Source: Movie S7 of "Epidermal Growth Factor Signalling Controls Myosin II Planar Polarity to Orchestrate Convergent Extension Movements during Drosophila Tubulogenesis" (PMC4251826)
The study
The authors film the renal (Malpighian) tubules of living Drosophila embryos as they take shape, follow their cells, and test what EGF signalling and Myosin II do in this process by genetic manipulation and laser ablation.

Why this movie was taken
It is part of the tests of altered EGF signalling. The caption gives the genotype as ctB>StingerRed, EGFRact: the ctB-Gal4 driver expresses a constitutively active EGF receptor in all tubule cells, together with a red fluorescent nuclear marker, shown in white, so each bright spot is a nucleus. The frames carry no genotype label, so the genotype rests on the caption and file order. Single panel, a z-projection centred on an anterior Malpighian tubule; anterior is left and dorsal is up. Confocal stacks were taken about every 45 s for 6 h; the printed clock runs from 0 to 360 min. Scale bar 10 µm.

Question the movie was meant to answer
How do the shape, length, width and position of the tubule, and the arrangement of its nuclei, behave over 6 h when the EGF receptor is active in all tubule cells?

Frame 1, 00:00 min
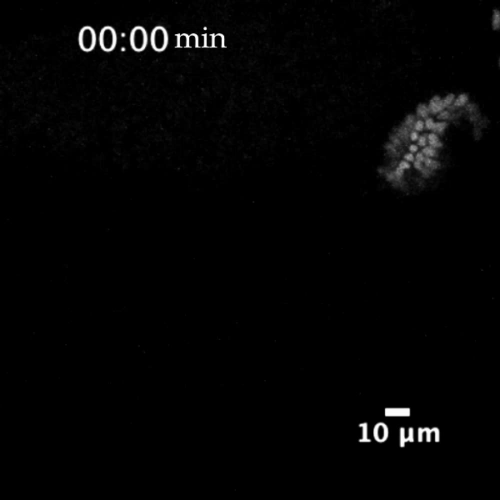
The anterior renal tubule of this embryo is still a short, broad tube, its epithelial cells not yet rearranged into a long, slender one. The nuclear marker shows several nuclei packed side by side across a stout body roughly 20–25 µm wide and about 50 µm long, which bends over dorsally into a fainter arm. That arm is the distal part, ending in the tip: the study's reconstruction of this embryo places the most distal cells there. The ventral end leads out of depth, toward the hindgut. A few nuclei at the posterior edge may belong to another tubule. The anterior field is empty of labelled nuclei.

In normal embryos, four tubules bud from the hindgut, grow by division, then lengthen mostly without it: cells intercalate around the circumference, so many cells around the lumen become about two, and the tube narrows as it extends. The anterior pair also travels forward, led by the bend, while tip cells hold on to muscles dorsally (PMC3898071). Tip cells secrete EGF ligand, and other work suggests this localised source gives the cells a proximal–distal bearing, orienting pulses of Myosin II that drive intercalation.

Here, by the caption, every tubule cell carries an active receptor, so signalling is present but should no longer depend on distance from the tip. If cells need only the signal, the tube should still narrow and extend; if they need its direction, rearrangement should falter. One frame cannot decide this.

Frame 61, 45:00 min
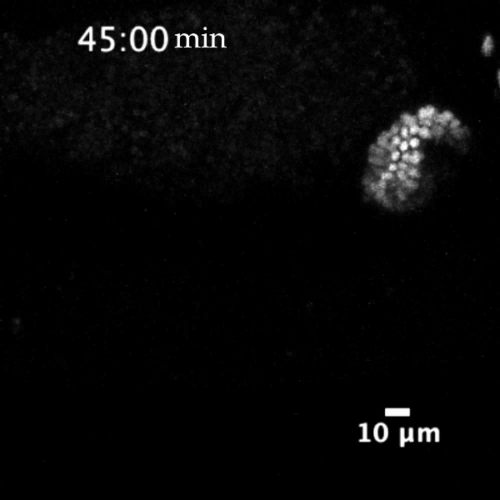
The tubule has barely remodelled in 45 minutes: it remains a stout hook about 23 µm wide, with several nuclei abreast and no net lengthening of its main body. Its bend has become rounder, and more nuclei are distinct in the short distal arm, perhaps because that part has moved closer to the imaged depth. The central nuclei largely keep their neighbours, so the cells show little of the exchange around the circumference that would narrow the tube. In the study's unmanipulated embryo the distal arm is already slimming and the bend advances about 22 µm over the same clock time, so this tubule is probably lagging, although the two clocks may not start at exactly the same stage.

The leading edge has shifted about 7 µm forward, and the nuclei behind it a similar distance forward and 2–5 µm ventrally, but a separate labelled nucleus posterior to the tubule also moved ventrally and somewhat forward. Much of this is therefore probably shared tissue or embryo movement, not active tubule migration. The nuclei brighten gradually, consistent with the Gal4-driven marker accumulating; this does not measure receptor activity. Weak rearrangement fits a loss of directional EGF information.

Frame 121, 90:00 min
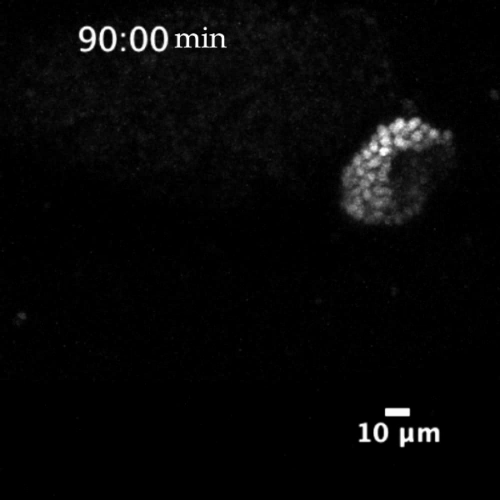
The tubule now bends into a tighter C and narrows only modestly, so its cells may be rearranging a little, but it is not becoming a slender tube. It changes little until about 75 minutes, then its ventral, proximal end curves posteriorly and the bright part of its main body thins from roughly 22 to 18 µm. Several nuclei still lie abreast there, while the dorsal distal arm tapers to one or two nuclei at its visible tip.

A slight rise in intercalation could explain this, but so could the tube rolling or tilting: dim, probably deeper nuclei of the proximal part now fill the bend and trace the ventral curve, so the apparent gain in length may be tissue turning into view. If the cells are intercalating, uniform receptor activation has not abolished it, though the result remains stout and curled.

The tubule's outline also moves about 8 µm forward and 5 µm ventrally. The posterior nuclei used earlier for comparison are no longer reliable at the edge of view, so active migration and carriage by surrounding tissue remain inseparable.

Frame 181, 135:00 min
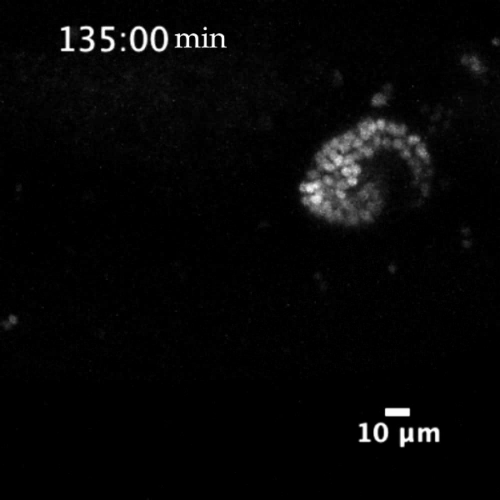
The tubule's distal arm now looks longer and slimmer, while the anterior bend and the proximal part behind it stay stout, so remodelling is uneven along the tube. The arm arches posteriorly and then hooks ventrally, dimming toward its tip, with mostly two nuclei visible across it and a width of about 8–10 µm. Around the bend and the curled proximal part, many nuclei still crowd together over roughly 20–30 µm. The study's reconstruction of this tubule's distal cells gives the same picture: the few rings nearest the tip are stringing out lengthwise, while those nearer the bend remain bundled. Some intercalation therefore does occur with the constitutive receptor, strongest close to the tip, which weakens the idea that rearrangement is blocked everywhere.

The anterior bend advances about 17 µm, roughly half of that after 120 minutes. Scattered nuclei anterior and ventral to it move forward much less, so the tubule is shifting relative to some neighbouring structures. A small nuclear cluster just dorsal to it travels along, however, so active migration and passive carriage probably remain mixed. In normal embryos a bend also leads the anterior tubule forward; the study's unmanipulated bend covers about 56 µm over the same clock interval, so forward movement here is under way but slow.

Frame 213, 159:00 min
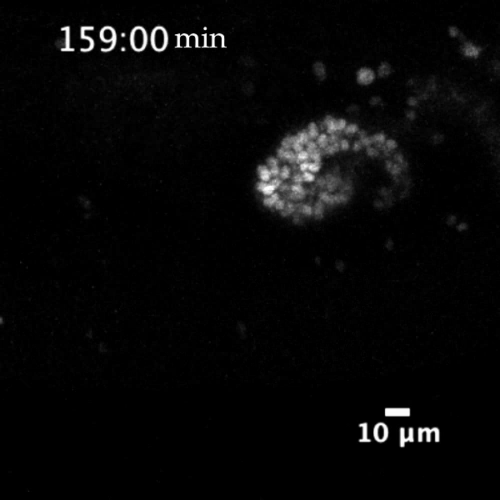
The tubule keeps advancing anteriorly as a stout hook, and it now clearly moves through its surroundings as well as with them. Its anterior bend gains about 17 µm at a steady pace, near 0.7 µm/min. The dorsal nuclear cluster that had kept up now lags, moving forward only about 5 µm while drifting dorsally, and other scattered nuclei also advance much less. This weakens passive carriage as the main explanation, although a pull from attached tissue remains possible.

The posterior turn of the distal arm follows only about 9 µm, so the hook stretches from roughly 53 to 61 µm along the anterior–posterior axis. The arm stays about two nuclei wide and its dim end curls further beneath it, so the tip is pointing ventrally and probably deeper instead of trailing straight back toward the dorsal muscles that tip cells normally grip (PMC3898071). The anterior bend and the proximal part behind it remain crowded, with nuclei largely keeping their neighbours. Forward movement thus proceeds without matching intercalation there, consistent with uniform receptor activity removing directional information, though from this movie alone that remains an inference.

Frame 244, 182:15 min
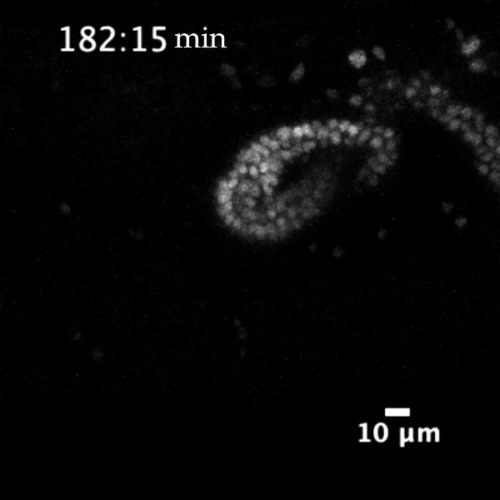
The tubule is now lengthening and narrowing along its dorsal, distal limb, in the pattern expected of convergent extension. The anterior bend, with a recognisable group of nuclei on its inner curve, advances about 16 µm, still near 0.7 µm/min, while the posterior turn of the distal limb follows only about 4–5 µm. The hook stretches from roughly 61 to 73 µm, and the slender part, two to three nuclei across and about 11 µm wide, extends into what had been crowded body, most clearly after about 171 minutes.

This weakens my previous suggestion that forward movement proceeds without matching intercalation: some rearrangement probably does occur with uniform receptor activity, although pulling or rotation could also thin the limb. The bend and the proximal limb behind it remain about 20 µm wide, so remodelling is still incomplete there. The distal end beyond the turn hangs ventrally as a short, dim hook and lags behind the bend, so part of the stretch may come from a tip that resists being carried forward.

Scattered nuclei nearby move much less, supporting movement through the surroundings. Another labelled tube, several nuclei across, emerges posteriorly and dorsally, probably a second tubule entering the imaged depth.

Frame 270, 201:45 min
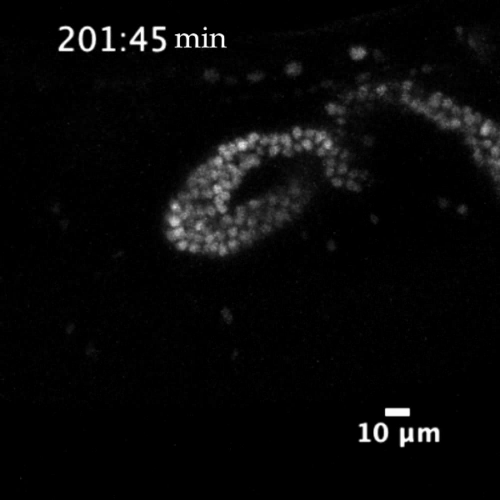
The tubule advances faster while its distal tip stays behind, as if anchored. The anterior bend gains about 20 µm at roughly 1 µm/min, and the posterior turn of the distal limb, which had lagged, now moves at least as far. Nearby scattered nuclei barely shift, again supporting movement through the surroundings.

The short end segment beyond that turn keeps its tip almost in place, within about 2 µm, so it swings from pointing forward to pointing backward and the hook opens. In normal embryos tip cells grip successive alary muscles for about 30 minutes each and so restrain the forward-moving loop (PMC3898071). A hold of that kind would fit here, but no muscle is labelled and drag from other tissue is possible. Some of the earlier stretching I attributed to convergent extension may therefore have been unfolding.

The dorsal slender stretch stays two to three nuclei wide without clearly lengthening, and the bend remains about 20 µm thick. The proximal limb looks longer and slightly slimmer, trailing behind the bend, but its dim end makes intercalation hard to separate from tilting. Uniform receptor activation thus leaves forward movement intact while narrowing remains incomplete.

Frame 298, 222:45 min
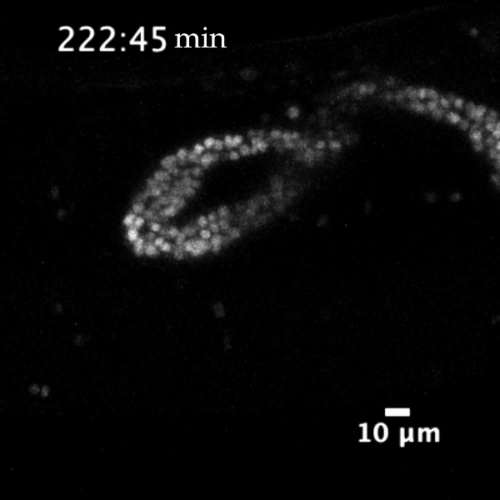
The tubule keeps advancing through its surroundings, but the pace falls off while its hooked distal end straightens, as if slack is running out. The anterior bend gains about 17 µm, starting above 1 µm/min and nearly stopping after about 219 minutes; a ventral nucleus moves only about 3 µm forward. The end segment beyond the dorsal turn swings dorsally and, late in the interval, its kink flattens into line with the rest of the distal limb. The tip itself rises about 15 µm and comes forward about 10 µm, so it is no longer held where it was. It may have let go and reached dorsally, where tip cells normally find their muscles, or simply been pulled straight.

The dorsal stretch of about two nuclei abreast now reaches farther, roughly 35 to 50 µm, and the proximal limb looks longer and slimmer. Intercalation probably contributes, though unfolding accounts for part of the gain and the proximal limb's dim end may be tilting. The bend remains crowded, about 20 µm thick. Uniform receptor activation therefore permits some narrowing, but it remains uneven along the tube.

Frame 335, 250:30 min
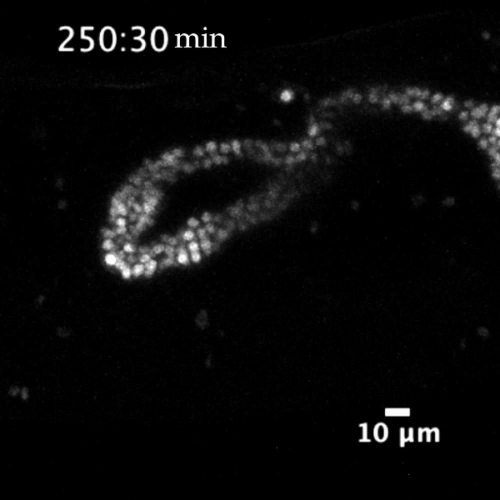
The tubule is still creeping forward and ventrally, but its distal end holds its place and the front has not finished narrowing. The anterior bend gains about 9 µm and drops about 8 µm, near 0.3 µm/min and fastest at the start. Several ventral nuclei now move forward 6–8 µm as well, while others barely shift, so carriage by surrounding tissue may account for much of this advance, unlike earlier.

The distal limb stays about two nuclei wide; its middle nuclei slide 11–15 µm forward, but those near its end hardly move for much of the interval. The end rises dorsally as a near single file of bright nuclei, one briefly drawn out lengthwise, as expected if the tip is attached and under tension, although neither tension nor its target is visible. The proximal limb stretches as the bend moves away from its dim, nearly stationary end, through limited intercalation, tilting or passive pulling. The bend remains about 20 µm thick, with nuclei crowded several abreast, so remodelling there has nearly stalled under uniform receptor activation.

Nuclei now form a step from the distal limb up to the posterior tube. The limb ends at the tip, so this is probably its end lying against or across a second tubule, not a continuation.

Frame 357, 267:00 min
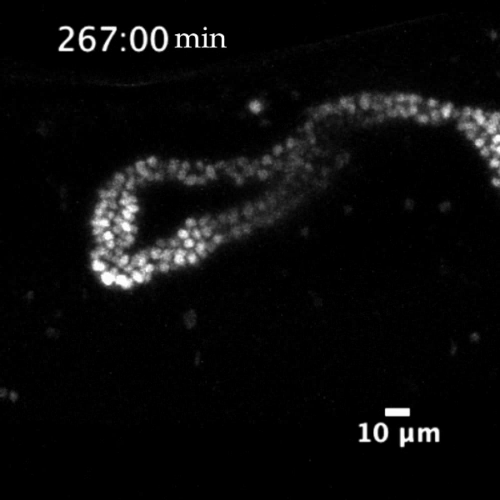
The tubule's distal end starts to pull away from where it had held, while its front almost stops advancing under its own power. The nuclei at the end of the distal limb slide about 9–12 µm forward and 5–6 µm ventrally, mostly late, at least twice as far as the front, whereas the column of nuclei on the anterior face of the posterior tube moves no more than about 3 µm. The steep step between them relaxes into a smooth slope, so the limb is sliding off the other tube. In normal embryos a tip cell recoils forward when it releases a muscle (PMC3898071); that may be happening here, but no muscle is labelled.

The leading bend creeps about 5 µm forward, but the scattered nuclei, ventral ones included, shift 2–5 µm the same way, so most of this is probably carriage. It also drops about 5 µm ventrally with no matching drop in the nuclei just ventral to it, so some movement is still its own. The rounded front squares off into a dorsal shoulder and a ventral corner as the distal limb, still two nuclei wide, sags.

The dim part of the proximal limb now shows roughly two rows of nuclei, consistent with limited intercalation, stretching or rotation. Between the corners the tubule remains about 18 µm wide, with nuclei several abreast, so narrowing stays uneven under uniform receptor activation.

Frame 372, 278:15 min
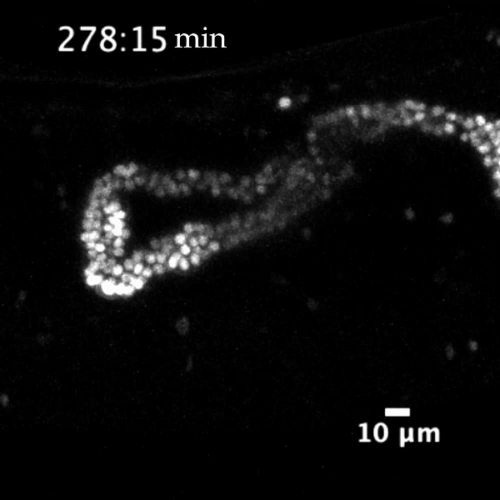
The tubule's distal end comes free of the posterior tube, and the whole distal limb slides forward into a nearly stationary front. The limb's end moves another 6–10 µm forward and up to 10 µm ventrally, opening a gap, while the nuclei on the anterior face of the posterior tube shift backward by 1 µm or less. The steep step seen there is therefore the rounded end of that tube, not a link to this one. The forward slide fits a tip that has lost its hold, as when normal tip cells release a muscle and recoil, but the attachment itself is not visible.

The dorsal shoulder moves about 8 µm forward, along with recognisable nuclei in the distal limb behind it, making the front more upright and its corners sharper. The limb sags but stays about two nuclei wide, so sliding and bending explain the change better than new intercalation. The front edge and ventral corner shift only about 3–4 µm forward and 3 µm ventrally, matched by the nearest ventral nuclei, so carriage by surrounding tissue can explain that drift.

The front limb remains about 18 µm wide, and the nuclear cluster on the proximal limb largely keeps its arrangement, so narrowing there has not visibly resumed under uniform receptor activation.

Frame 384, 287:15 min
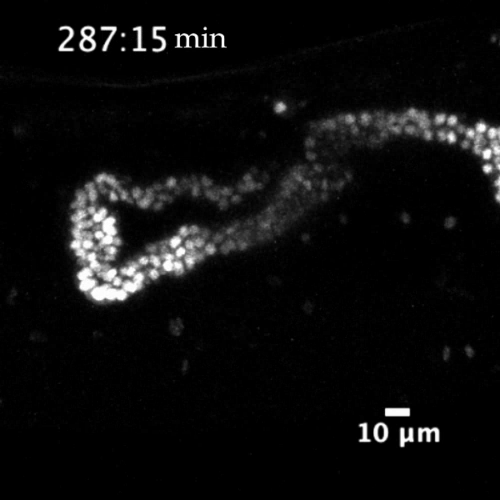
The tubule's distal limb is now buckling behind a front that has nearly stalled. Its nuclei slide about 8–9 µm forward, while the front edge gains only about 4 µm, little more than the 2–4 µm drift of nearby scattered nuclei. The slightly curved limb becomes a wave: a dip forms behind the dorsal shoulder, clear by about 283 minutes, and the shoulder sharpens late as it shifts forward and ventrally. With its tip no longer held behind, the limb is probably shortening the distance between its end and the shoulder, by recoil or by being carried forward with nowhere to go. It stays about two nuclei wide, so new intercalation is not evident.

The limb's dim posterior end is now plainly separate from the posterior tube, as expected of a free distal end. The column of nuclei on that tube's anterior face instead descends onto the dim proximal limb. The two may meet near the hindgut, or simply overlap in the projection.

The front limb is still about 18–20 µm wide and its nuclei largely keep their neighbours, so narrowing has not resumed there.

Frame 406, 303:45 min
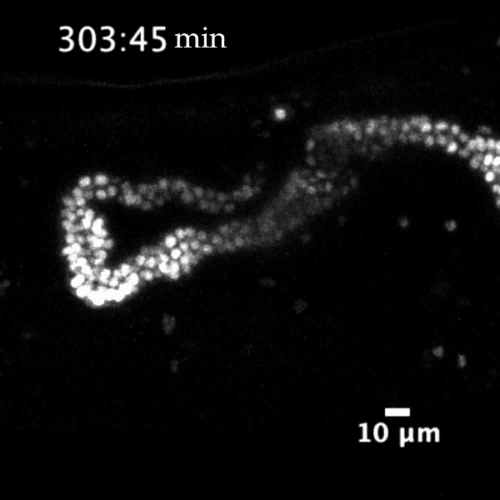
The tubule has nearly settled, and its distal limb stops sliding into the stalled front. The front edge gains only about 3–4 µm, nearly all before about 299 minutes. Ventral scattered nuclei shift a similar distance forward, so carriage by surrounding tissue could explain this small advance.

The limb's nuclei and the dip behind the dorsal shoulder move about the same 2–5 µm, again before about 298 minutes, and then stay within about 1 µm. The limb is therefore moving with the front instead of being fed into it. The dip by the shoulder hardly deepens, and the shoulder broadens from a peak into a squarer corner, while the wave nearer the tip sags by about 3 µm. Whatever drove the limb forward has probably been spent, so the compression I proposed is not building steadily. The posterior tube and a nearby dorsal nucleus sink about 3 µm together, suggesting shared movement, probably of the gut or body.

The front limb remains about 17–20 µm wide, with nuclei several abreast, and the cluster on the proximal limb largely keeps its neighbours. Even with time and little forward movement, these cells show no renewed intercalation, consistent with uniform receptor activity leaving narrowing incomplete.

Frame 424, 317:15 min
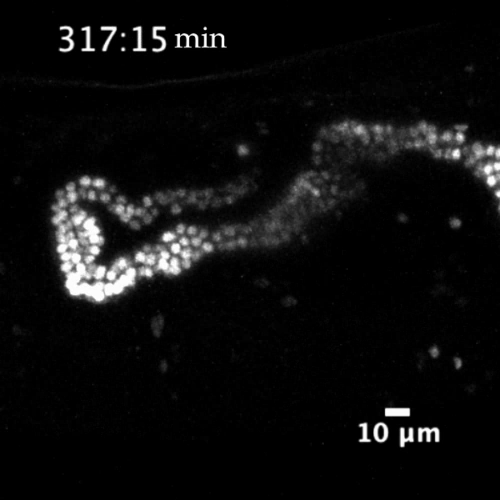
The tubule's distal limb is folding more sharply behind the shoulder while the front stays nearly stalled. The limb's two shallow waves persist until about 308 minutes. The posterior one then flattens, and the dip next to the shoulder deepens by roughly 6–8 µm into a single kink, as the limb behind it slides 5–7 µm forward again. The free distal end is not squeezed by tubule behind it, so the slack is probably being gathered by local bending, recoil or carriage of the end, and the compression I thought was easing has instead become concentrated. The limb remains about two nuclei wide, with no clear new intercalation.

The front edge gains only 3–4 µm, matched by the ventral scattered nuclei, so carriage can explain it. The posterior tube edges backward 2–3 µm, whereas the bright dorsal nucleus moves about 15 µm forward and 15 µm ventrally, mostly after 308 minutes, coming close above the limb's end. That cell, possibly a migrating haemocyte, is a poor marker of shared gut or body movement, contrary to my last note.

The front limb stays about 20 µm wide and the cluster on the proximal limb keeps its arrangement, so narrowing remains incomplete.

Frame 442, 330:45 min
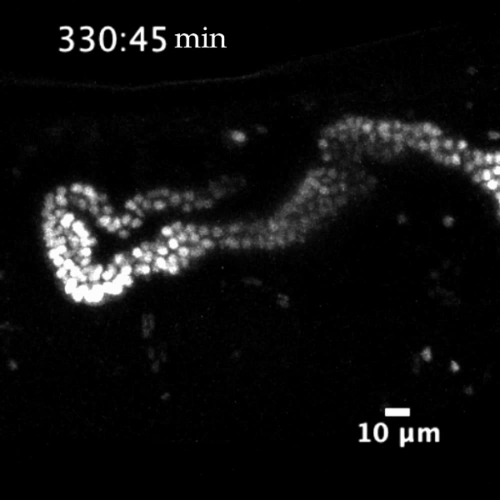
The tubule has settled into its bent form, and the remaining change is mostly a tilt of the front. The dorsal shoulder and upper front edge gain about 4 µm, but the ventral corner gains only 0–2 µm, so the front limb leans forward at its dorsal end. Most scattered nuclei drift forward 2–4 µm too, so surrounding tissue could carry much of this without active migration.

The distal limb slides towards the shoulder again: its kink shifts about 5 µm forward and 3 µm ventrally and its dim end moves forward too. The shoulder sinks with the kink, which does not deepen, so slack is no longer clearly accumulating there. The posterior part of the proximal limb and the posterior tube instead edge back 2–4 µm, so the tubule's two limbs now move in opposite directions.

The front limb remains about 18–20 µm wide, while nuclei in the cluster on the proximal limb keep their neighbours. The cells thus show no late catch-up in intercalation, consistent with uniform receptor activation depriving them of directional information.

The bright dorsal nucleus reverses, moving about 5 µm dorsally, which supports an independently moving cell.

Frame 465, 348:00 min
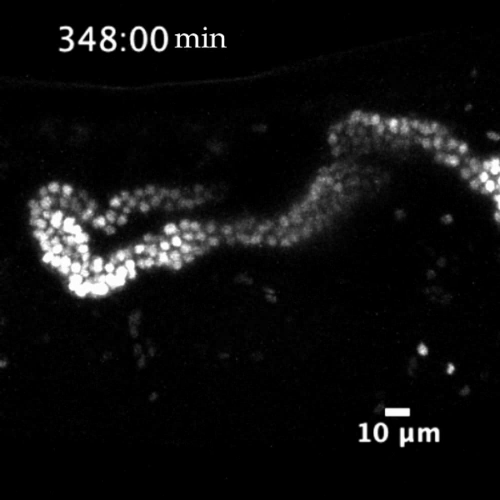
The tubule's front limb is pivoting about its ventral corner as its two limbs move in opposite directions. The dorsal shoulder gains about 6 µm forward at a fairly steady pace, while the corner edges back 1–2 µm and rises about 3 µm. The kink and the dim end of the distal limb slide forward by a similar 6–7 µm, so this limb moves with the shoulder as a unit, about two nuclei wide.

Ventral scattered nuclei also move about 5 µm forward, so carriage could explain the shoulder's gain. The proximal limb goes the other way: its posterior part retreats 4–7 µm and the posterior tube 3–6 µm, with the cluster near the corner following by 1–3 µm. The ventral side is therefore probably being drawn backward along the proximal limb, perhaps by the hindgut to which it connects, while surrounding tissue slides past.

The front limb remains about 20 µm wide and the proximal cluster keeps its neighbours, so even near six hours these cells show no late intercalation. This fits lost directional EGF information, though the movie contains no control.

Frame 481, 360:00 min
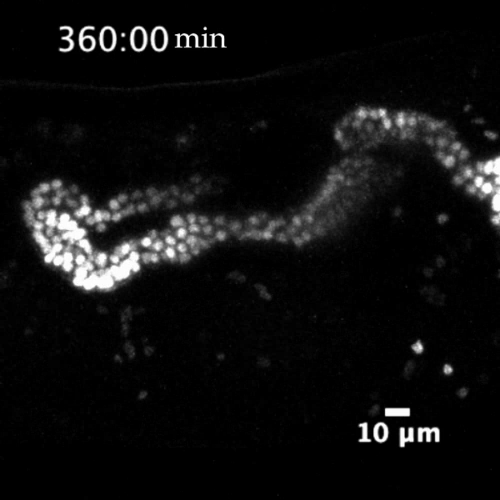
The tubule is being drawn out slightly along its proximal limb, not remodelled. The dorsal shoulder edges 2–4 µm forward and the kink about 2 µm, but the distal limb behind them has all but stopped, moving 1 µm or less, although most ventral scattered nuclei still drift 2–4 µm forward. The ventral corner and the proximal cluster move 2–3 µm backward and dorsally, and the next bend along that limb moves back about 6 µm. The proximal limb is therefore probably still being pulled posteriorly, perhaps with the hindgut. Its dim stretch lengthens by about 3 µm, which passive tension or tilting could explain without intercalation.

The front limb is still about 18–20 µm wide, and its nuclei largely keep their neighbours. Over six hours, then, uniform receptor activation let this tubule travel forward, bend and form a slender distal limb about two nuclei wide, but left the front several nuclei abreast. Incomplete, uneven narrowing fits cells that receive the EGF signal without its direction, although the frames show neither Myosin nor an unmanipulated control.

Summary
Renal tubule cells normally exchange places around the circumference, so the tube narrows as it lengthens, and localised EGF from the tip is thought to orient this. By the caption, every cell here carries an active receptor, which should mask that direction. The tubule was short and stout at 0 min and barely changed by 45 min. By 135–159 min its bend led forward while the dorsal limb became two nuclei wide. That limb is the distal one: the study's reconstruction of this embryo ends there, at the tip; the ventral limb is proximal. The bend advanced at 0.7 µm/min, then about 1 µm/min near 200 min, passing scattered nuclei that hardly moved, while the hooked tip stayed in place and then swung dorsally. The bend slowed after about 219 min. The tip end held again to about 245 min, then pulled free and slid forward (250–287 min), and the distal limb buckled behind a squared front. Later drift was largely shared with nearby tissue, and the proximal limb edged back. By 360 min slender stretches flanked a front still 18–20 µm wide.

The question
The movie answers the descriptive question fairly well. The tubule remains folded and lengthens, though unfolding and deeper parts entering view inflate the gain. It narrows unevenly: 0 and 159 min show the crowded body, 250:30 and 303:45 show limbs two to three nuclei wide beside a thick front, and 360:00 shows that front still several nuclei abreast. The front moves roughly 140 µm forward, partly by carriage. The study's unmanipulated embryo starts similarly, but its bend covers at least 195 µm by about 287 min and is about 6–9 µm thick there. The reconstruction to 241 min shows rings nearest the tip strung out while those near the bend stay bundled. Active receptor in all cells therefore delays and limits narrowing without abolishing movement or intercalation. That fits lost directional information. But these are single embryos, and the frames do not exclude too strong a signal, or extra cells, since EGF also promotes tubule division (PMC3898071). Myosin is not shown.

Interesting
1. The front stays stout between slender stretches (250–360 min), and rearrangement is best near the tip. Cells farther from the tip may depend more on directional EGF, or bending may hinder their exchange. I am fairly sure of the pattern, not the cause. Membrane and Myosin imaging near the tip and at the bend, with cell counts and matched controls, would test this.

2. The distal end behaves like an intermittent anchor: nearly still while the bend gains 20 µm (182–202 min), held again at about 217–245 min, then sliding 15 µm or more forward by 278 min, after which the limb buckles. In normal embryos tip cells grip alary muscles, release and recoil (PMC3898071). I am confident of the motion, moderately of the anchoring. Labelling tip cell and muscle, or cutting the tip early, would test it.

3. A bright dorsal nucleus moves about 15 µm forward and ventrally, then partly reverses (308–331 min). It could be a haemocyte; in other work these cells supply matrix to tubules (PMC2941037). I am fairly sure it moves independently, unsure of its identity. A haemocyte marker would identify it; ablation would test any role.

